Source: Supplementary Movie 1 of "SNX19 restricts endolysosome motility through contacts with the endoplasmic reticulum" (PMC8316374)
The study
The authors work on SNX19, a mammalian sorting nexin with two predicted transmembrane domains and a PX domain that binds the lipid PI(3)P. They express tagged SNX19 in cultured human cells and image it with organelle markers, to find where it sits and whether it has a role in the behaviour of endosomes and lysosomes (together, endolysosomes).

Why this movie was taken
It is part of the basic description of SNX19 localisation in living cells. A human osteosarcoma U-2 OS cell, with no drug treatment described, was co-transfected with SNX19-GFP (full-length SNX19) and LAMP1-RFP (marks endolysosomes). Three panels show the same small region of one cell: left, SNX19-GFP in grey; middle, LAMP1-RFP in grey; right, the merge, with SNX19-GFP in cyan and LAMP1-RFP in red. Live fluorescence imaging, one frame every 0.75 s for about 58 s; the clock is printed in the right panel. Scale bar 10 µm, according to the supplement.

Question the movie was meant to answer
How is the SNX19-GFP signal distributed relative to LAMP1-RFP-labelled organelles, and how does each signal behave over about one minute?

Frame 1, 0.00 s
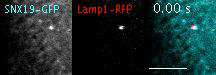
The system is the thin outer region of a U-2 OS cell, where endolysosomes share the cytoplasm with the endoplasmic reticulum (ER). LAMP1-RFP sits in the limiting membrane of endolysosomes. In mammalian cells generally, these organelles are carried along microtubules by kinesins and dynein, with pauses between runs, and they often touch the ER. SNX19 could meet them in two ways: its transmembrane segments would anchor it in a membrane, in this protein family the ER (PMC8864675), while its PX domain could bind PI(3)P, a lipid of endosomal membranes. The movie asks whether SNX19 accompanies endolysosomes, and whether the two signals stay together as either moves.

At the start, SNX19-GFP occupies two pools. Most is a grainy, widespread signal that fades toward the cell margin, probably ER membrane, though no ER marker is present and cytosolic or out-of-focus signal could contribute. The rest is concentrated in one bright punctum at the only clear LAMP1-positive organelle. The two signals overlap but their centres differ by roughly 0.3–0.5 µm. That could mean SNX19 is enriched on one side of the organelle or in an apposed membrane, but motion between exposures or channel misalignment could also produce it. A fainter SNX19 spot about 3 µm away lacks detectable LAMP1. One frame cannot show whether the pairing is stable.

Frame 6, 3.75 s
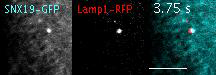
The endolysosome moves from pausing to moving, and its SNX19 goes with it. For about 2.25 s the LAMP1-positive organelle only jitters by a few tenths of a micrometre. Over the next 1.5 s it travels roughly 1 µm along the periphery and somewhat toward the cell margin. That averages about 0.6 µm/s, compatible with motor-driven transport on a microtubule, although no microtubules are labelled and two steps are too few to establish a run.

The SNX19 punctum makes the same displacement at the same time, which favours attachment over chance overlap. SNX19 could sit in the endolysosome's own membrane or in a tightly tethered neighbouring one, such as ER.

SNX19 stays offset on the side away from the cell margin during both pause and movement. This weakens exposure delay as the explanation, but constant channel misalignment remains possible. The fainter SNX19 spot stays nearly in place, without convincing LAMP1, so the shift is not the whole cell drifting.

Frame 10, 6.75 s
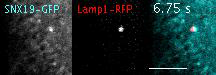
The endolysosome has paused again, and its SNX19 pauses with it. For about 2.25 s the LAMP1-positive organelle creeps only 0.1–0.2 µm. In the last 0.75 s it and the SNX19 punctum shift together by roughly 0.4 µm, now along the periphery and slightly away from the cell margin. Stop-and-go motion like this could reflect opposing motors or tethering, but one step cannot separate a motor-driven move from a jostle.

SNX19 still lies on the side facing the cell interior, so it trailed during the earlier move and is now nearer the front. A delay between exposures should flip the offset when direction reverses, so that explanation weakens further. Fixed channel misalignment remains possible.

A second faint SNX19 punctum becomes visible about 9 µm away by 4.50 s and persists, without detectable LAMP1. It may have moved into focus, and could be a LAMP1-poor endosome or a local ER concentration.

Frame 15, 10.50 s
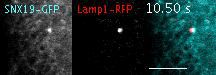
The endolysosome reverses again, and its SNX19 reverses with it. Between 6.75 and 7.50 s the LAMP1-positive organelle makes another step of about 0.4 µm away from the cell margin, holds for roughly 1.5 s, then returns about 0.7 µm toward the margin and along the periphery between 9.00 and 10.50 s. At about 0.45 µm/s, the return is only a little slower than its first outward step, so it could reflect a change of motor as well as a tethered organelle moving within a confined space. SNX19 follows throughout and stays on the interior-facing side, so the association survives another reversal, though fixed channel misalignment could still explain the constant offset.

Both signals weaken between 7.50 and 9.00 s and recover together, more likely because the organelle leaves focus briefly than because SNX19 unbinds and rebinds. SNX19 dims more than LAMP1, so a brief partial loss cannot be ruled out. The nearer LAMP1-poor SNX19 spot dims after 8.25 s but stays faintly in place. The farther one is lost from view by 10.50 s; it may have left focus or dispersed.

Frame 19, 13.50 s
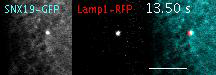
The endolysosome continues its slow return toward the cell margin and along the periphery, and its SNX19 goes with it. The LAMP1-positive organelle covers roughly 1 µm in 3 s, but unevenly: about 0.3 µm in the first 0.75 s, little more than jitter for the next 1.5 s, then about 0.5 µm in the last step. Continuing the same heading across a near-pause suggests a constrained path, probably a microtubule with intermittent motor engagement, though pulling by a tethered membrane could look similar.

SNX19 follows the same small steps and the near-pause without lagging, and its offset of 0.4–0.5 µm toward the cell interior barely changes. This strengthens the case for physical coupling but still cannot separate a fixed SNX19 domain from channel misalignment. A faint strand of SNX19 signal sometimes appears beside the organelle, roughly along its path. It could be an ER tubule in contact, but it is barely above background. No other SNX19 punctum persists as clearly.

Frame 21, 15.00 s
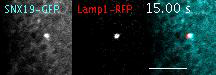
The endolysosome picks up speed along the same heading, and its SNX19 moves with it. The LAMP1-positive organelle advances about 0.3 µm along the periphery in the first 0.75 s, then about 0.55 µm in the next, now also veering slightly toward the cell margin. With the step just before, this makes three consecutive moves in roughly the same direction at about 0.4–0.75 µm/s. That fits a short motor-driven run along a microtubule better than random jostling, although motor and track are unlabelled.

The SNX19 punctum matches both steps and stays on the interior-facing side. It becomes broader and brighter, but LAMP1 does so at the same time and the distance between their centres hardly changes. A shared change points to the organelle coming into better focus or blurring as it moves, so it need not mean more SNX19 has been recruited.

A faint SNX19 spot about 4–5 µm away, without detectable LAMP1, stays nearly in place, so the organelle is moving through the cytoplasm rather than drifting with it.

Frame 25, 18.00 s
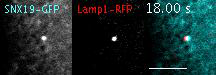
The endolysosome's directed run does not hold. It now shuttles back and forth before a larger displacement, and its SNX19 follows every turn. From 15.00 s the LAMP1-positive organelle shifts about 0.5 µm along the periphery, returns by roughly the same amount by 16.50 s, then sets off again. It covers about 0.4 µm, then about 0.8 µm obliquely toward the cell margin by 18.00 s, ending roughly 1 µm from where it began. Such quick reversals would fit competing kinesin and dynein or recoil on a tether, though neither is labelled.

The faint SNX19 spot about 4–5 µm away stays put without detectable LAMP1 and dims by the end, so the reversals are not whole-field shake.

SNX19 keeps nearly the same offset toward the cell interior throughout. A domain on a freely turning organelle should change orientation, so this constancy makes channel misalignment more likely, unless a contact holds the organelle's orientation. Either way, SNX19 and LAMP1 remain coupled.

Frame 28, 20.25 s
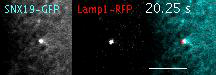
The endolysosome keeps its heading this time, moving obliquely toward the cell margin without reversing, and its SNX19 travels with it. The LAMP1-positive organelle covers about 1.1 µm in 2.25 s, in steps of roughly 0.3, 0.25 and 0.6 µm. With the two preceding steps this makes a directed excursion of over 2 µm. Slowing and then resuming on a similar heading probably reflects motors that repeatedly engage the same track, and random jostling becomes less likely. The outward direction would suit kinesin, but microtubule polarity is not shown here.

The SNX19 punctum makes nearly the same displacement and stays on the interior-facing side, now trailing. By 20.25 s, after the longest step, it is drawn out on that side and its centre lies about 0.65 µm from that of LAMP1, against roughly 0.5 µm before. Membrane pulled behind a moving organelle would do this, but so would motion during the exposure, and one frame cannot decide.

The faint LAMP1-poor SNX19 spot is distinct again by 20.25 s, at the same place and now about 5.5 µm away. Its earlier dimming was therefore probably focus or noise, and the endolysosome has moved relative to the surrounding cytoplasm.

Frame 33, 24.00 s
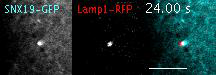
The endolysosome's outward run has stalled, and its SNX19 stalls with it. The LAMP1-positive organelle creeps only 0.2–0.3 µm in the first 2.25 s, then moves about 0.2 µm and finally about 0.3 µm, mostly along the periphery and slightly toward the cell margin. Because it resumes without first reversing, it was probably held by a tether, an obstacle or weakly engaged motors on the same track. One possible obstacle is a small SNX19-poor gap less than 2 µm away, which has stayed in the same place since the start while the organelle came to it. It could be an unlabelled organelle that excludes the ER-like pool, but closeness alone does not show that it blocks the way.

The SNX19 punctum keeps pace through the pause and the restart. It stays drawn out toward the cell interior for the whole interval, with its centre about 0.5–0.65 µm from that of LAMP1. It keeps this shape while the organelle barely moves, so motion blur is not a sufficient explanation. An attached SNX19-containing membrane, perhaps ER, may be stretched or lie along the organelle's inner side.

The LAMP1-poor SNX19 spot remains visible and nearly still, now about 6 µm away, so it is a lasting structure.

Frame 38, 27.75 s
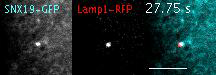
The endolysosome is almost stationary again, and its SNX19 stays with it. The LAMP1-positive organelle barely moves for the first 1.5 s, then creeps about 0.4 µm toward the cell margin over the remaining 2.25 s. That slow creep follows the restart seen just before, so the restart did not become a sustained run. The motors may be weakly engaged, or a contact may be restraining the organelle.

The SNX19 punctum remains drawn out toward the cell interior, but its overlap with LAMP1 increases: the centres move closer by 0.15–0.2 µm between 24.00 and 27.75 s. Fixed channel misalignment could set a constant offset but would not produce this change. The SNX19-bearing membrane is probably shifting relative to the LAMP1-positive one, or the pair is turning; a small focus change could contribute.

Faint SNX19 signal extends toward the cell interior, ending at 27.75 s in a dim patch about 2 µm away without detectable LAMP1. It could be a contacting ER tubule or a passing membrane; detachment from the punctum is not shown. The distant LAMP1-poor spot stays in place.

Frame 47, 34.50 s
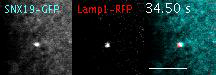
The endolysosome has settled into its longest pause so far, and its SNX19 stays with it. Over 6.75 s the LAMP1-positive organelle shifts only 0.2–0.3 µm, mostly in the first few seconds and slightly toward the cell margin, far less than in its earlier runs. Tethering, an obstacle or balanced motors could hold it, but none is labelled. It rests about 2 µm from the stationary SNX19-poor gap.

SNX19 persists without transport, so its association does not depend on the organelle moving. The punctum stays drawn out along the line toward the cell interior, and from 30.75 s it lies more over LAMP1: the centres are only about 0.35 µm apart through 34.50 s, against about 0.5 µm at 28.50–30.00 s. This lasts for seconds while the organelle is nearly still, so neither motion blur nor frame-to-frame noise explains it. The SNX19-bearing membrane may have shifted over the endolysosome, or the pair may have turned or tilted; the frames do not say which.

The dim SNX19 patch beside the organelle breaks up and varies without a traceable path, so it gives no evidence of detachment. The distant LAMP1-poor spot stays in place, then becomes less distinct at 34.50 s, as it has before.

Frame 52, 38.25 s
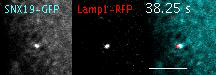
The endolysosome remains in its long pause, with only a small shift near the end, and its SNX19 stays with it. The LAMP1-positive organelle jitters by 0.1–0.2 µm until about 36 s, then creeps roughly 0.3 µm along the periphery by 38.25 s. At about 0.1–0.2 µm/s this is far slower than its earlier runs, so it is probably still held by a tether, an obstacle or weakly engaged motors.

SNX19 stays closely superimposed on LAMP1 until 37.50 s, with the centres about 0.3–0.35 µm apart. By 38.25 s, as the organelle creeps, they separate to nearly 0.5 µm, with SNX19 again clearly on the interior-facing side. The change of about 0.15 µm exceeds the earlier frame-to-frame jitter. It could reflect a flexible contact lagging behind the moving organelle or slight rotation, but it rests on one frame so far.

A dim SNX19 patch without detectable LAMP1 lies about 2.5 µm toward the cell interior by the end, perhaps local ER; no continuous connection is visible. The distant LAMP1-poor spot is distinct again in place, so its fading at 34.50 s was not a loss.

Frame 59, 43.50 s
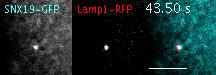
The endolysosome stays almost still until about 40.50 s, then creeps again, and its SNX19 makes the same move. The LAMP1-positive organelle jitters by no more than 0.1 µm at first, then travels about 0.4 µm along the periphery and slightly toward the cell margin. At about 0.1 µm/s, this is again far below its earlier runs and keeps roughly their heading. It looks like weakly engaged motors or a slowly yielding tether, although gentle cytoplasmic flow could also carry it.

The SNX19 punctum keeps its interior-facing offset. Its overlap with LAMP1 looks slightly larger at the end, but only within frame-to-frame flicker, so it adds no evidence for membrane rearrangement.

The dim SNX19 patch about 2.5 µm away recurs in nearly the same place and does not follow the organelle. It is therefore probably a local part of the ER-like pool rather than membrane being towed. The distant LAMP1-poor spot also stays put, now about 7 µm away.

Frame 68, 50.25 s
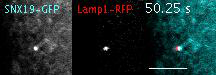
The endolysosome returns to near-rest, and its SNX19 stays with it. The LAMP1-positive organelle creeps only 0.2–0.3 µm along the periphery, mostly before 48.00 s, and then barely moves. The previous slow drift has therefore faded rather than become a run, as expected if a tether, an obstacle or disengaged motors hold the organelle. The SNX19 punctum shifts equally and keeps its interior-facing offset, so the pairing persists through another pause.

The local SNX19 patch about 2–3 µm away now looks like part of a strand. A faint ridge of SNX19 runs from near the punctum toward the cell interior in most frames, along the border of the stationary SNX19-poor gap. At 49.50–50.25 s a second limb strengthens on the gap's far side, so the two form an arch around it. ER tubules bordering an unlabelled organelle could look like this. However, the arch is only slightly brighter than the surrounding pool, and contact with the endolysosome is not established.

The LAMP1-poor spot about 7.5 µm away stays in place, and a second lies about 3 µm from it, somewhat farther from the organelle. Neither follows the endolysosome, so not every local SNX19 concentration is coupled to it.

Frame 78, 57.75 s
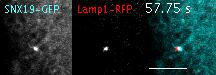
The endolysosome ends the movie at rest, and its SNX19 remains with it. Over these 7.5 s the LAMP1-positive organelle shifts by no more than about 0.1 µm, so even the earlier creep has stopped. A tether, an obstacle or disengaged motors could hold it. SNX19 keeps its interior-facing offset of about 0.5 µm; the punctum looks drawn out at 57.75 s, but this is within its usual flicker.

The SNX19 arch beside the organelle breaks up within a few seconds as its far limb weakens, while the near strand, leading from beside the punctum to a variable patch about 2–3 µm away, remains faintly visible to the end. The SNX19-poor gap between them keeps the place it has held throughout the movie, so it is a stable feature, perhaps an unlabelled organelle excluding the ER-like pool. The endolysosome rests about 2 µm from it, but whether the two touch or the gap blocks movement is not shown. The nearer LAMP1-poor spot stays in place, while the farther one fades, perhaps out of focus.

Across about 58 s, SNX19 stays coupled to this endolysosome through runs, reversals and pauses. The movie cannot tell whether it lies in the organelle's membrane or a closely attached one.

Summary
LAMP1-RFP marks an endolysosome near the edge of a U-2 OS cell, while SNX19-GFP forms a diffuse, probably ER-like pool plus one bright punctum at this organelle. In other work, the family's N-terminal segments anchor it in the ER and the SNX19 PX domain binds PI(3)P (PMC8864675), so SNX19 could sit in one membrane and bind another. The movie tests only whether the two signals stay together.

The organelle moved in a stop-and-go manner. It jittered, stepped and reversed until about 10 s, then moved mostly along the periphery and toward the cell margin, with brief reversals near 16 s. A directed excursion of over 2 µm ended at 20.25 s. By then it lay about 4.6 µm from its start. Over the remaining 37 s it added only about 2.3 µm, with long pauses at 27.75–36 s and 50.25–57.75 s. The runs suggest intermittent microtubule motors and the pauses a tether, an obstacle or disengaged motors; none was labelled. SNX19 followed throughout. The most persistent LAMP1-poor SNX19 spot stayed nearly still.

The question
The movie answers partly. For this organelle, SNX19-GFP is concentrated beside and partly over LAMP1-RFP, and the two make nearly the same displacements through reversal (10.50 s), directed movement (20.25 s) and pauses (38.25 and 57.75 s). Their joint displacement of about 7 µm between 0.00 and 57.75 s makes chance overlap unlikely. Most SNX19 area, however, is a diffuse pool without detectable LAMP1, and a few spots lack it too, so localisation is not exclusively endolysosomal. According to the authors' supplement, most such paired puncta are relatively static and this one is a rarer moving example, so its motility is not typical. With one organelle and no ER marker, the movie cannot show how common the pairing is, which membrane holds SNX19, or whether SNX19 affects movement.

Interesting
1. SNX19 stays on the interior-facing side, but its distance from the LAMP1 centre changes: about 0.5 µm early, up to 0.65 µm at 20–24 s, about 0.35 µm at 31–37 s while the organelle is nearly still, then about 0.5 µm again. Fixed channel misalignment could set the average but not these changes. A contacting membrane that shifts or stretches, or slight turning, could. The change is fairly certain, its cause is not, and focus may contribute. Imaging multicolour beads, swapping the fluorophores and adding an ER marker at super-resolution would test this.

2. The endolysosome slows strongly after about 20 s while keeping SNX19, having come within 2 µm of a small SNX19-poor gap that stays in place throughout the movie. A tether, possibly involving SNX19, or an unlabelled obstacle might restrain it, but it also ran while carrying SNX19. The slowing is clear; its cause is a guess. Tracking many endolysosomes with ER, microtubules and other organelles labelled, with SNX19 depleted or its PX domain mutated, would test this.

3. A nearly stationary SNX19 spot without detectable LAMP1 recurs throughout the movie. It could be an early endosome or a local ER concentration. Its persistence is fairly certain, its identity is not. Co-imaging RAB5 or EEA1, a PI(3)P probe and an ER marker would distinguish these.

